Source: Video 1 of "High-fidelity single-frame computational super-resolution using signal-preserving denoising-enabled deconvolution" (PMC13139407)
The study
The authors develop 3Snet-CLID, a processing method that takes one ordinary microscope frame, removes noise with a trained neural network and then applies Richardson-Lucy deconvolution to sharpen it. They test it on standard samples and on fixed and live cells.

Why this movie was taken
It is a live-cell test of the method, on actin during immune synapse formation. A living Jurkat T cell (human T cell line) sits on a coverslip coated with anti-CD3 antibody; imaging of such cells began within 10 min of loading them. F-actin is labelled with F-tractin-StayGold, shown in grey (brighter means more label). Left panel: the widefield recording (WF). Right panel: the same frames after 3Snet-CLID, so it is computed from the left panel and is not a separate recording. The paper calls the lamellipodial actin region the dSMAC and the lamellar actin region the pSMAC. No drug treatment is stated. Printed clock 0.0 to 99.0 s, 100 frames, so about 1 s apart. Scale bar 2 µm.

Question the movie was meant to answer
How is actin arranged in different regions of the cell, does it move or change over time, and what can be seen in each panel?

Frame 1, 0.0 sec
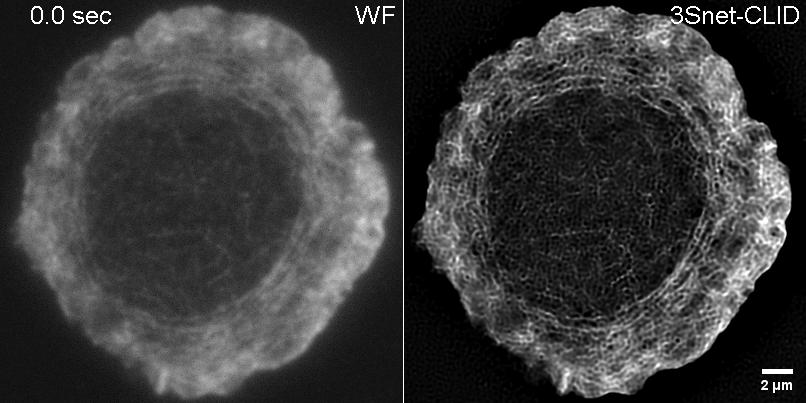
Anti-CD3 on the coverslip stands in for an antigen-presenting cell: it cross-links the T-cell receptor complex, and the Jurkat cell responds by spreading and rebuilding its cortical actin into a radially organised synapse. In other work on these cells, receptor signalling activates WAVE2 and Arp2/3, which grow branched actin at the edge (dSMAC). Formin-made filaments are swept inward and bundled by myosin II into concentric arcs (pSMAC), and this retrograde flow carries receptor microclusters toward an actin-poor centre. F-tractin reports only filaments, so myosin, receptors and flow forces must be inferred. The movie asks whether these zones persist and move over about 100 s.

The cell is already well spread, about 23 µm across, with all three zones in place. F-tractin is densest in the scalloped outer rim, consistent with a branched lamellipodial network. Inside it, bundles run parallel to the edge as arcs, faint but present in the widefield and separated into strands after processing. They border a depleted centre about 14 µm wide, which still holds a few thin filaments visible in both panels. The finer mesh there appears mainly after processing, so it may be partly amplified noise. One frame cannot show flow.

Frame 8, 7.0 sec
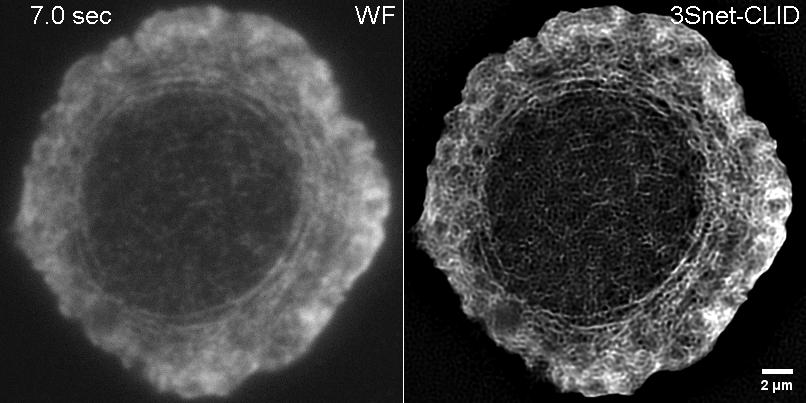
The synapse holds its shape while its actin flows inward through it. The cell edge and the zone boundaries stay almost in place, yet along the flank and the top the dSMAC network moves toward the centre at roughly 65 to 75 nm per second. The pSMAC arcs inside it move at about 25 to 30, and those on the opposite side at about 13. Widefield shows the same movement. Assembly at a stationary margin is therefore probably balanced by retrograde flow, and slower arcs downstream imply that actin compacts or disassembles on the way in. In other work on Jurkat cells this flow came mainly from actin polymerisation rather than myosin II (PMC6898998).

In the dSMAC, F-tractin also brightens in patches along one side of the margin, first beside the scalloped edge and then, by about 5 s, farther along it. Local Arp2/3-driven assembly is likely, but ruffling would also concentrate label. A short spike at the opposite margin fades within a few seconds.

In the centre, a thin filament present at the start has gone, and a hooked one lasts from about 5 to 7 s with matching widefield streaks, suggesting that some central filaments are real and short-lived.

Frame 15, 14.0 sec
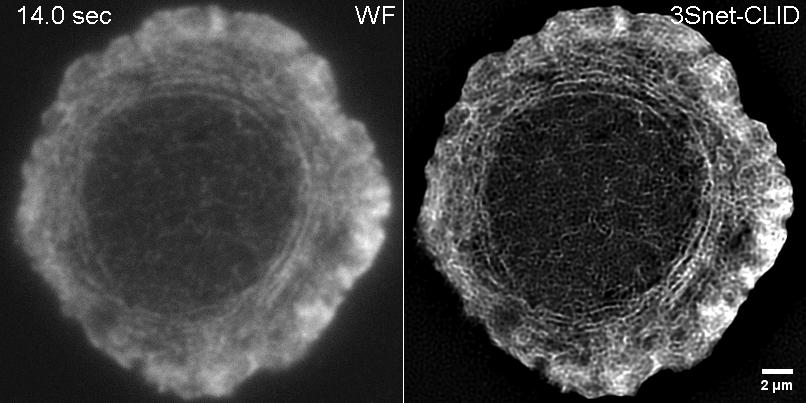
The pSMAC on one flank consolidates its actin while carrying it inward. At 7 s this flank is a fairly continuous mesh. From about 10 s F-actin there gathers into a few long, parallel arcs that stay distinct to 14 s, and arcs also separate more clearly along the top of the ring. Widefield shows the same strands, so this is not only sharpening. The arcs creep toward the centre at about 25 nm per second, while the dSMAC network outside them arrives at about 60 to 75. Such slowing could pack filaments into arcs by itself, and myosin II-driven bundling of formin-made filaments probably helps, though neither protein is labelled.

Outside these arcs, a depleted patch about a micrometre across, faint since the start, deepens from about 10 s, while the dSMAC beyond it brightens and its edge barely advances. The patch as a whole keeps its place between arcs and margin, although the network around it flows inward, so it must be continually renewed. Local disassembly is plausible, but membrane lifting off the coverslip could also dim it.

The central boundary changes little over these seconds, and its thin filaments keep changing.

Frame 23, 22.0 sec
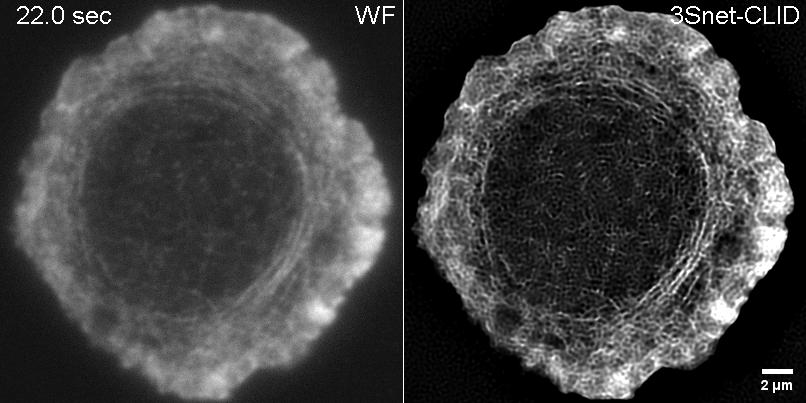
The pSMAC delivers its innermost arc to the edge of the actin-poor centre, where the arc fades. At the top of the ring and along the shoulder this long arc lay about 7.2 µm from the ring's centre at the start. It reaches about 6.5 µm by 22 s, losing contrast after about 19 s, while the next arcs follow from outside and shorter, staggered strands become clearer along the shoulder. Disassembly at the inner boundary, matched by arrival of new arcs, would keep the ring in place without whole-ring contraction.

On the flank where arcs had gathered by 14 s, F-actin stays bundled as several nearly parallel strands, visible in both panels and strongest by 21 to 22 s, which also creep inward at about 25 nm per second. Myosin II crosslinking and compaction by the faster flow behind them could both maintain the bundle.

The depleted patch outside the bundled flank persists, as does another on the opposite lower flank. Beyond the first, dSMAC F-actin concentrates lower along the margin and into a compact spot by 21 to 22 s, without clear edge advance. Local assembly or membrane folding could produce this.

Central widefield shows mostly faint points and short streaks, so the dense, rippled mesh after processing is doubtful as filament structure.

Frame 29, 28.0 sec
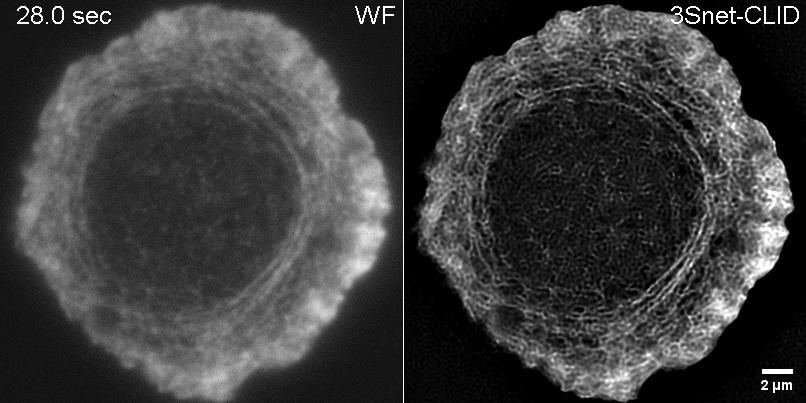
The pSMAC replaces a lost inner arc with the next one arriving from outside. Along the top and shoulder, a long arc becomes distinct by 26 to 28 s about 7.3 µm from the ring's centre, with a darker gap separating it from outer strands, in widefield too. It is not the earlier innermost arc, which has drifted in to about 6.2 µm and nearly vanished. Arcs thus appear to travel inward, fade at the edge of the centre and be succeeded, at about 25 nm per second here.

On the consolidated flank, the parallel strands persist and drift inward. The compact F-actin spot at the neighbouring margin dims by about 15% between 22 and 28 s but remains in place, and the edge beside it neither advances nor clearly retracts. Net disassembly, faster export into the flow or a relaxing membrane fold could each explain the dimming. The depletion outside the bundles remains, as does the one on the lower flank.

Around 25 to 26 s, fine central filaments appear faintly in widefield, then become indistinct. The centre shows no matching inward drift.

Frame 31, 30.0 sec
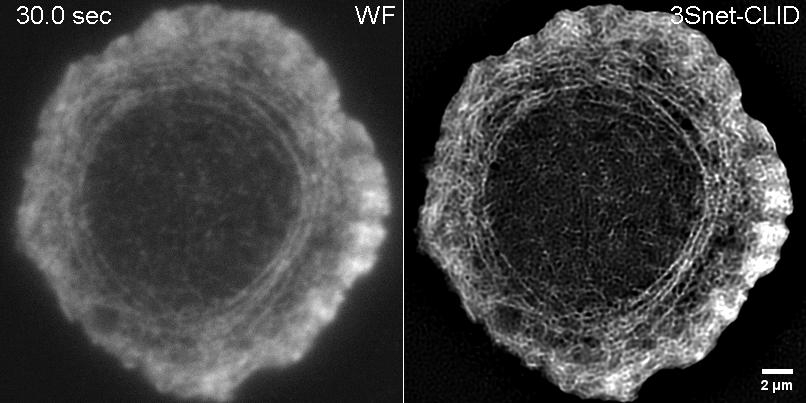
The dSMAC concentrates F-actin again along the consolidated flank while the arcs inside it hold. By 30 s the scalloped margin there carries brighter, more compact lobes, including one lower down that strengthens at 29 and 30 s. Widefield shows these lobes too, though the processed panel looks more contrasted at 30 s, so the size of the gain is uncertain. The edge barely moves. Local Arp2/3-driven assembly that outpaces export into the retrograde flow would fit, as would membrane folding.

The pSMAC bundle keeps its parallel strands, and one on its outer side, broken into short pieces at 28 s, reads as a longer oblique strand by 30 s. Filament alignment, probably myosin II-assisted, could explain this, but two seconds is too short to establish it.

The depleted patch outside the bundle remains dark. At the pace seen so far the arcs would move only about 0.05 µm in these two seconds, so the ring looks still although its inward drift continues across neighbouring frames.

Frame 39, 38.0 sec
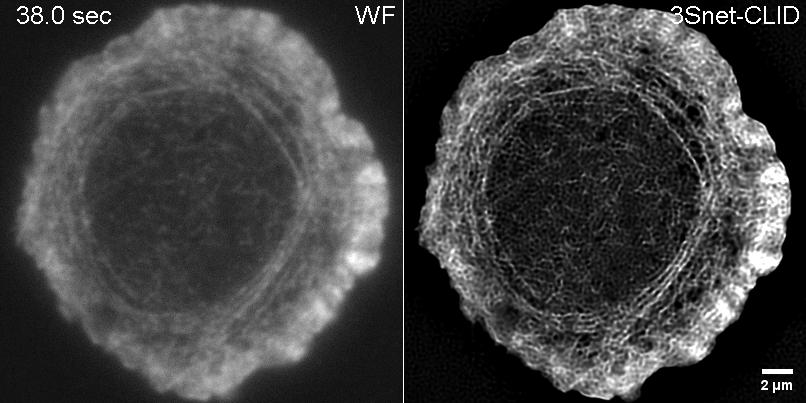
Part of the pSMAC is straightening as its arcs flow inward. On the consolidated flank, the curved bundle at 30 s flattens gradually and becomes nearly straight by 37 to 38 s. Its innermost strand moves inward by roughly 0.2 µm, while a strand outside it moves about 0.5 µm and closes up on it. Arcs of the adjoining shoulder, advancing at about 35 nm per second, also straighten and meet it at a corner, with wider gaps between their strands. A straight strand becomes distinct along the top by 38 s. Widefield shows these changes, so they are not only products of sharpening. Arcs pulled taut by myosin II between anchored points would straighten like this, but flow that differs in speed around the ring could also reshape them.

The strands move steadily while the far side of the ring advances much more slowly, so the centre is encroached on from the flank and shoulder rather than closing evenly.

In the dSMAC, one lower F-actin lobe dims slightly while the lobe next to it and those higher on the flank brighten. The edge there barely moves, consistent with local turnover over a continuous retrograde flow or with membrane folding.

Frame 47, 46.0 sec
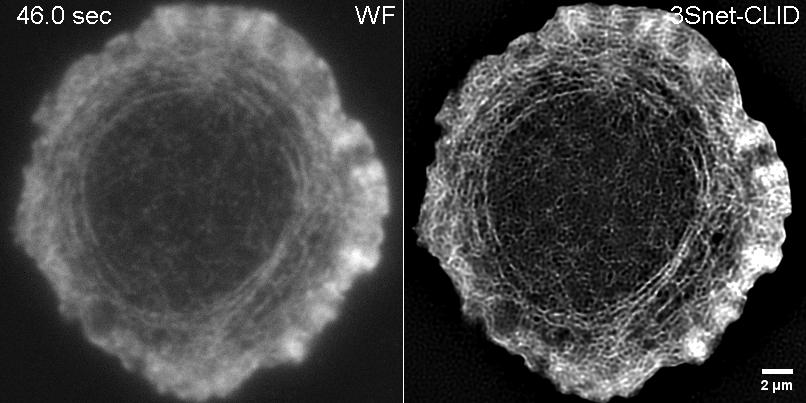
The pSMAC loses part of its taut geometry as its innermost shoulder arc breaks up at the edge of the centre. At 38 s this nearly straight strand, now about 6.9 µm from the ring's centre, spans the shoulder and meets the flank bundle at a corner. By about 41 s it is interrupted partway along, and by 43 to 46 s short, curved, parallel strands occupy the stretch nearest the corner, while the upper shoulder becomes a more fragmented mesh. The corner rounds off and the boundary there bows slightly outward, in widefield too. Arcs farther out keep moving inward meanwhile, so the boundary probably shifts outward because one arc disassembles before its successor arrives, rather than because anything moves back. Severing or turnover at the end of an arc's journey would fit, and no recoil of cut ends is evident.

On the opposite side, inner arcs become more distinct by 46 s, so bundling varies around the ring. A small depleted patch outside the flank bundle is prominent from 41 s.

In the dSMAC, a compact F-actin spot at the lower margin brightens gradually across the interval without clear edge advance, again fitting local assembly or folding.

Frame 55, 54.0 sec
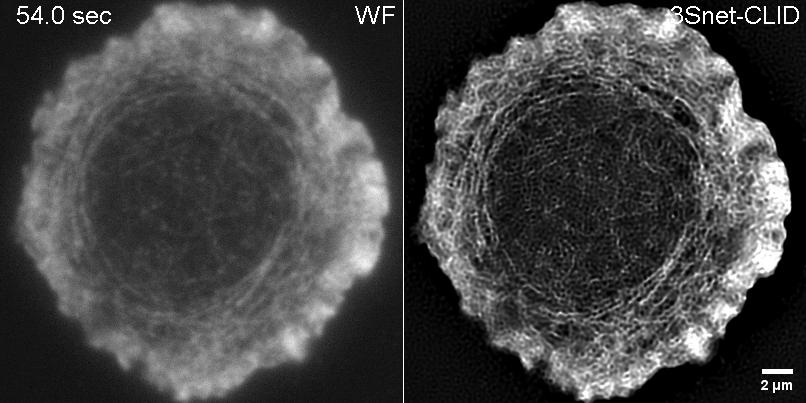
The pSMAC brings two flank arcs together as they flow inward. On the lower part of the flank, two arcs that were almost a micrometre apart at the start close to about 0.4 µm by 46 s and read as one strand by about 50 s, because the outer arc travels faster than the inner one. Compaction by flow and myosin II crosslinking could both produce such convergence. Higher on the flank the bundle instead loosens after about 51 s into a fainter, splayed set of strands in both panels, and the small depleted patch just outside it shrinks into mesh. Lower tension, disassembly or arrival of new filaments could contribute.

Meanwhile, the short parallel strands near the former corner lose definition by about 50 s, and a smooth curved arc occupies that stretch by 53 to 54 s. Along the adjoining shoulder, the dark slit between inner and outer strands widens from about 49 s. It is not new: it has travelled about 1.4 µm inward since about 29 s, with the arcs that border it. Arcs on the opposite side also sharpen.

A thin, nearly straight central filament appears in widefield around 47 to 50 s, so it is probably real. The compact dSMAC spot at the lower margin persists to 53 s, without edge advance.

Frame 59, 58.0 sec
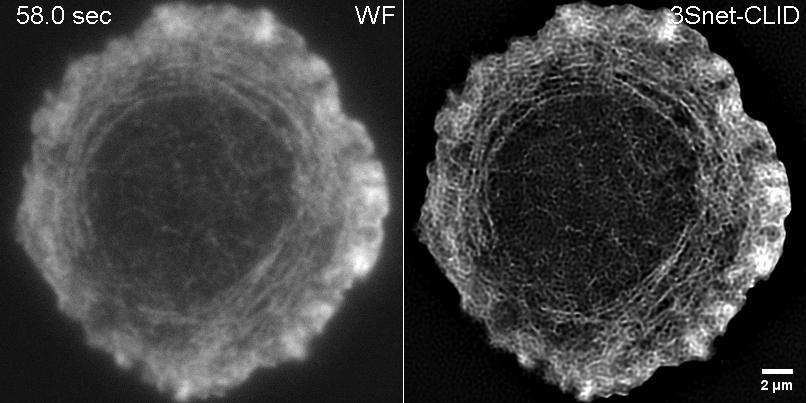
The pSMAC re-tightens the upper flank strands that had splayed by 54 s, so that loosening was local and brief. Between 55 and 57 s they draw into closely spaced parallel ones. By 58 s the innermost forms a nearly straight, compact strand with looser strands outside it, visible in widefield too, in line with the merged strand lower on the flank. Renewed crosslinking and tension, probably from myosin II, would explain this, as would new filaments delivered from outside and packed against slower ones. The arcs continue inward at about 25 to 30 nm per second, which amounts to only about 0.1 µm in these four seconds.

Elsewhere in the ring, inner arcs remain continuous, and the gap along the shoulder now lies as a narrow slit between long strands that are moving in together.

In the dSMAC, the compact spot at the lower margin weakens by 58 s while the edge holds, which fits local disassembly, export into the flow or an unfolding ruffle. The lobes beside the flank persist. Central filaments still change from second to second, with a curved one at 55 s gone by 58 s.

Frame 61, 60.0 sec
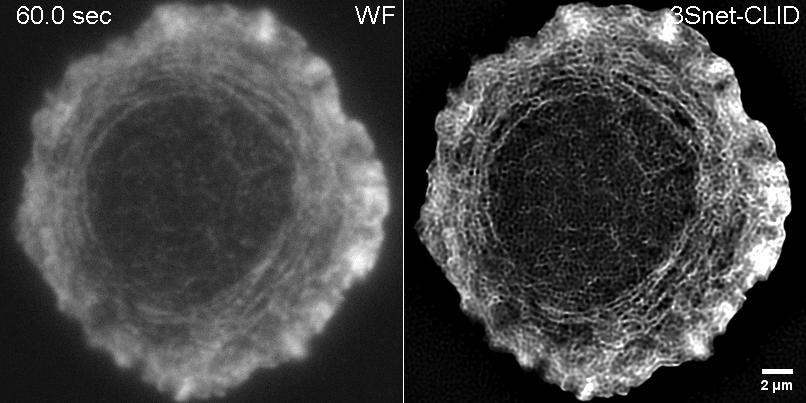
The actin-poor centre briefly gains an organised filament structure beside the pSMAC shoulder. Two filaments, one oblique and one running toward the ring, are faint in widefield at 58 s and form a clear open V at 59 to 60 s. Both arms stand well above other central streaks in widefield, so the V is probably real, unlike the dense mesh around it, which becomes more conspicuous at 60 s mainly after processing. New assembly or two filaments crossing could make this shape. It need not be an Arp2/3 branch, since the junction is far larger than a single branch point, and entry into the focal plane is also possible.

On the flank, the compact inner strand of 58 s remains the strongest strand in widefield at 60 s, while separate, gently curved strands lie outside it. It looks less prominent only after processing, so the re-tightening has lasted these two seconds.

The shoulder slit, dSMAC lobes and cell edge change little, and the arcs' inward drift over two seconds is only about 0.05 µm.

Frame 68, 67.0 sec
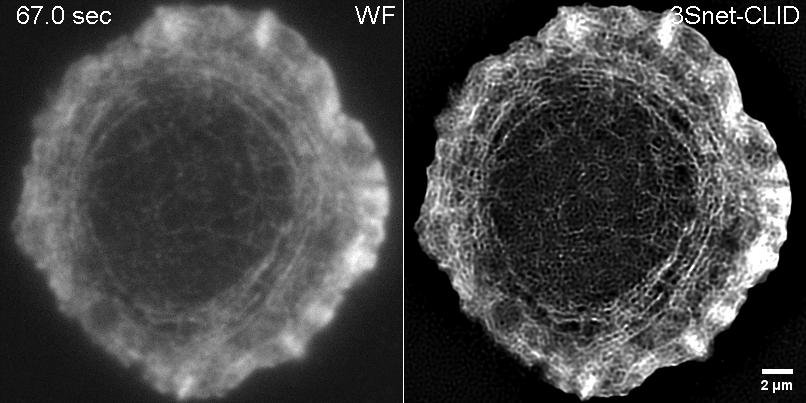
The pSMAC re-forms arcs where its shoulder meets the flank, rebuilding a stretch that was disorganised. At 60 s the F-actin there is an irregular mesh. By 64 to 65 s strands following the ring's curve begin to emerge, and by 67 s several nearly parallel arcs link the two sectors in both panels. The flank bundle also shows well-spaced strands outside its bright inner one from about 64 s. The network here keeps flowing inward, at about 25 to 40 nm per second in the arcs and faster outside them, so new arcs may be assembling from filaments delivered by the dSMAC. Alignment of formin-made filaments by myosin II could contribute, as could reorientation of the existing mesh.

The central V comes apart: its arm toward the ring fades by about 62 s and the oblique one a second or two later. At 67 s a longer, wavy filament runs toward the flank, visible in widefield and therefore probably real, but many small loops around it appear mainly after processing and are doubtful.

In the dSMAC beside the shoulder, a compact F-actin lobe becomes a band hugging the margin by 67 s, with a dimmer patch behind it. Edge assembly with inward export or disassembly behind would fit, as would membrane folding.

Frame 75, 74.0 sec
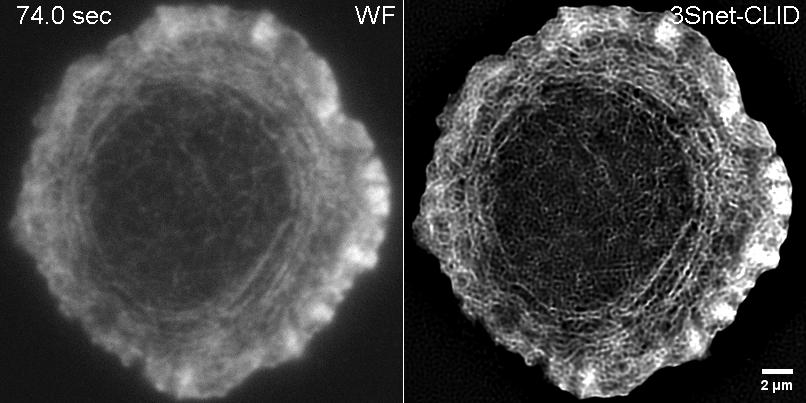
The pSMAC straightens its flank bundle again, so the taut geometry seen near 38 s can recur. At 67 s several curved, broken strands run along this flank. From about 70 s the innermost becomes more continuous, and by 73 to 74 s it is a long, nearly straight strand, set apart by a narrow dark gap from parallel strands outside it. Widefield shows the pair clearly. The strand has moved inward by about 0.2 µm, and the pSMAC on this side flows at about 40 nm per second. Myosin II pulling on crosslinked filaments probably contributes, though end-to-end joining or replacement in the moving network would look similar. The shoulder's smooth arcs break into finer mesh by 74 s, so order is lost in one sector as another consolidates.

In the centre, the wavy filament of 67 s is fainter at 68 s and reduced to fragments by 69 to 70 s. Farther in from the shoulder, an oblique one appears around 70 s and changes shape through 74 s, with a faint widefield counterpart. The cross-hatched texture below it is probably processed noise.

In the dSMAC, the bright spots at the lower margin hold their intensity and the edge stays put, so assembly there keeps pace with loss into the flow.

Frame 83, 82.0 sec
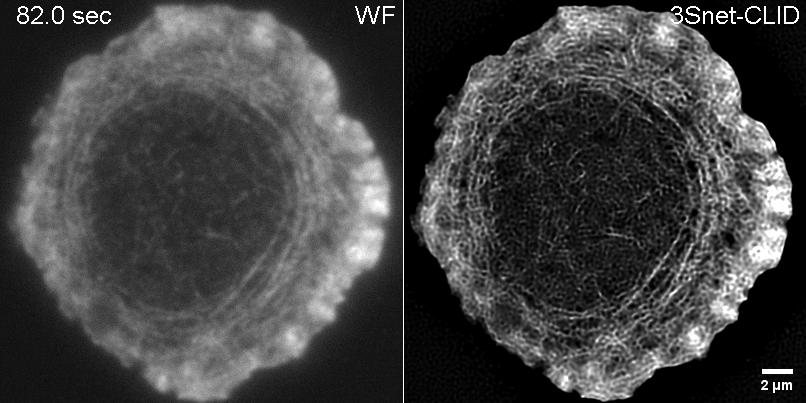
The pSMAC joins its separate sectors into long concentric arcs, so ordering the shoulder does not require the flank to lose its bundle. At 74 s the shoulder is fine mesh and the straight flank pair ends at a corner. Shoulder strands lengthen from about 77 s, and by 81 to 82 s two or three nearly parallel arcs curve from the top of the ring into the flank, clearly in widefield too. The corner rounds off as the flank strands bend to follow the ring. The shoulder arcs advance inward by about 0.4 µm meanwhile and the flank strand by about half that, so unequal flow could help smooth the corner. Alignment of formin-made filaments, probably with myosin II crosslinking, would also explain the joining.

Between these arcs and the bright flank lobes of the dSMAC, the small depleted patch darkens from about 77 s, and its dark core moves inward by roughly 0.4 µm, as part of the flowing network would. The lobe beside the shoulder notch fades by 81 to 82 s without clear edge retraction. Local disassembly or membrane movement fits that loss.

A short central filament is distinct in both panels at 82 s, while the oblique one of 74 s has gone.

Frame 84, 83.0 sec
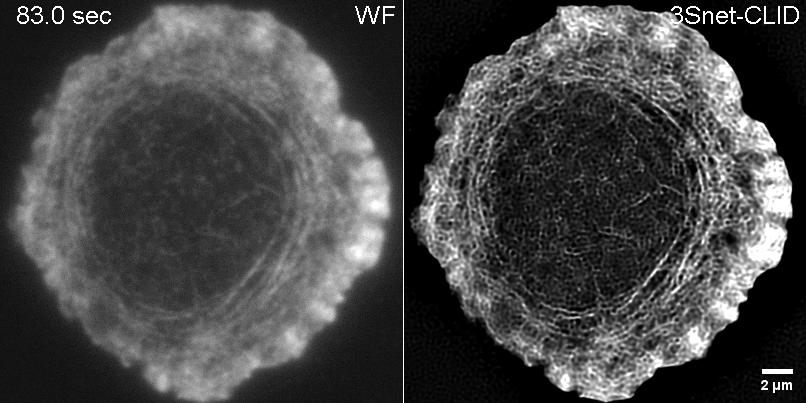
The actin-poor centre gains a filament assembly that reaches the pSMAC, while the ring itself looks unchanged. At 82 s a short oblique segment near the flank and a second piece meeting the inner arcs are both already faint in widefield. One second later F-tractin outlines them more strongly, together about 4 to 5 µm long. Widefield shows the same path, so it is probably real, unlike the surrounding fine loops.

The two pieces are each about 2 µm long and emerge over about two seconds. Fast formin-driven elongation could produce pieces of this size, but simultaneous strengthening along the whole path fits existing filaments settling into focus near the coverslip, or several segments aligning, at least as well. A link to the ring cannot be told from overlap.

The short central filament of 82 s persists but dims. The shoulder and flank arcs, the depleted spots and the dSMAC edge show no visible change, as expected when the inward flow amounts to only about 0.05 µm in one second.

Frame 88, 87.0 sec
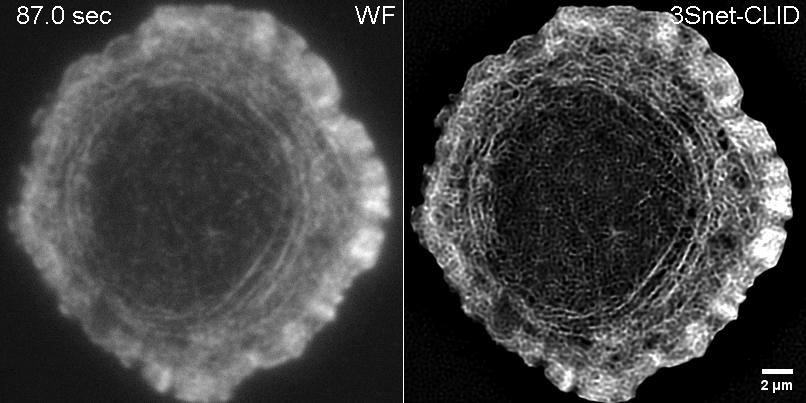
The actin-poor centre condenses one of its short filaments into a small star-like focus. The short central filament distinct at 82 s, which dimmed at 83 s, contracts to a bright spot by 84 s, looks irregular at 85 s, and by 87 s is a point with short radiating arms. Widefield shows it from 84 to 87 s, so the focus is probably real, though processing may exaggerate its arms. Filaments gathered by crosslinkers or myosin could form it, as could local nucleation. WASP- and Arp2/3-dependent foci occur in primary T cells, but were not found in Jurkat cells (PMC4355629), so that identity is unlikely without a label.

The separate assembly that reached the ring at 83 s outlasts a single frame: its inner segment shortens to a streak by 84 s, its bent path persists to 86 s and it weakens by 87 s, favouring disassembly or loss of focus.

In the pSMAC, the flank bundle opens into three or so separate parallel strands by 86 to 87 s, and the shoulder arcs persist, still moving inward at about 25 to 35 nm per second. Outside them, the lower depleted patch becomes shallower from 85 s, perhaps refilling, while the upper one remains. The edge holds.

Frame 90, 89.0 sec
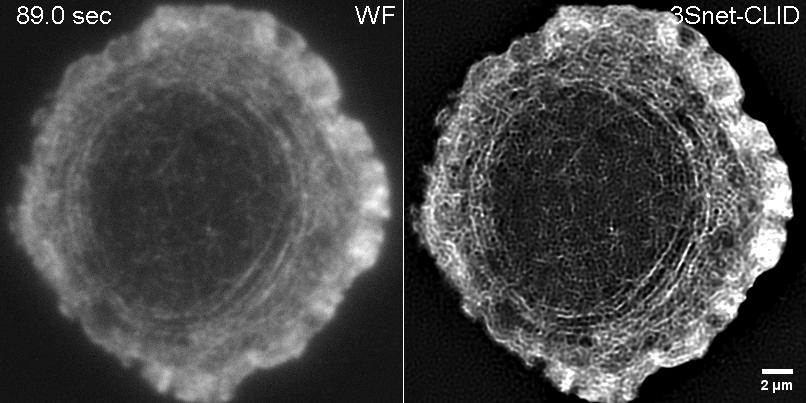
The pSMAC draws its flank strands back into the curve of the ring, giving the actin-poor centre a rounder outline. At 87 s the strands run fairly straight to an irregular junction with the shoulder. By 89 s they bow gently and continue more smoothly into the shoulder arcs, in widefield too. Easing tension or filament realignment and joining could do this within two seconds. The arcs go on drifting inward, but by less than 0.1 µm, so this is a change of shape rather than contraction of the whole ring.

In the centre, the star-like focus stays in place but loses most of its arms, leaving a compact point by 89 s. Its persistence in both panels supports a real actin focus, whereas the arms may have disassembled or left focus. Its stillness also shows that the inward flow of the arcs does not extend this far into the centre. Nearer the top of the ring, an oblique filament about 2 µm long becomes distinct in widefield at 89 s. The honeycomb texture around it is stronger only after processing and is doubtful.

The dSMAC lobes and edge hold their positions while the network between them and the arcs continues inward.

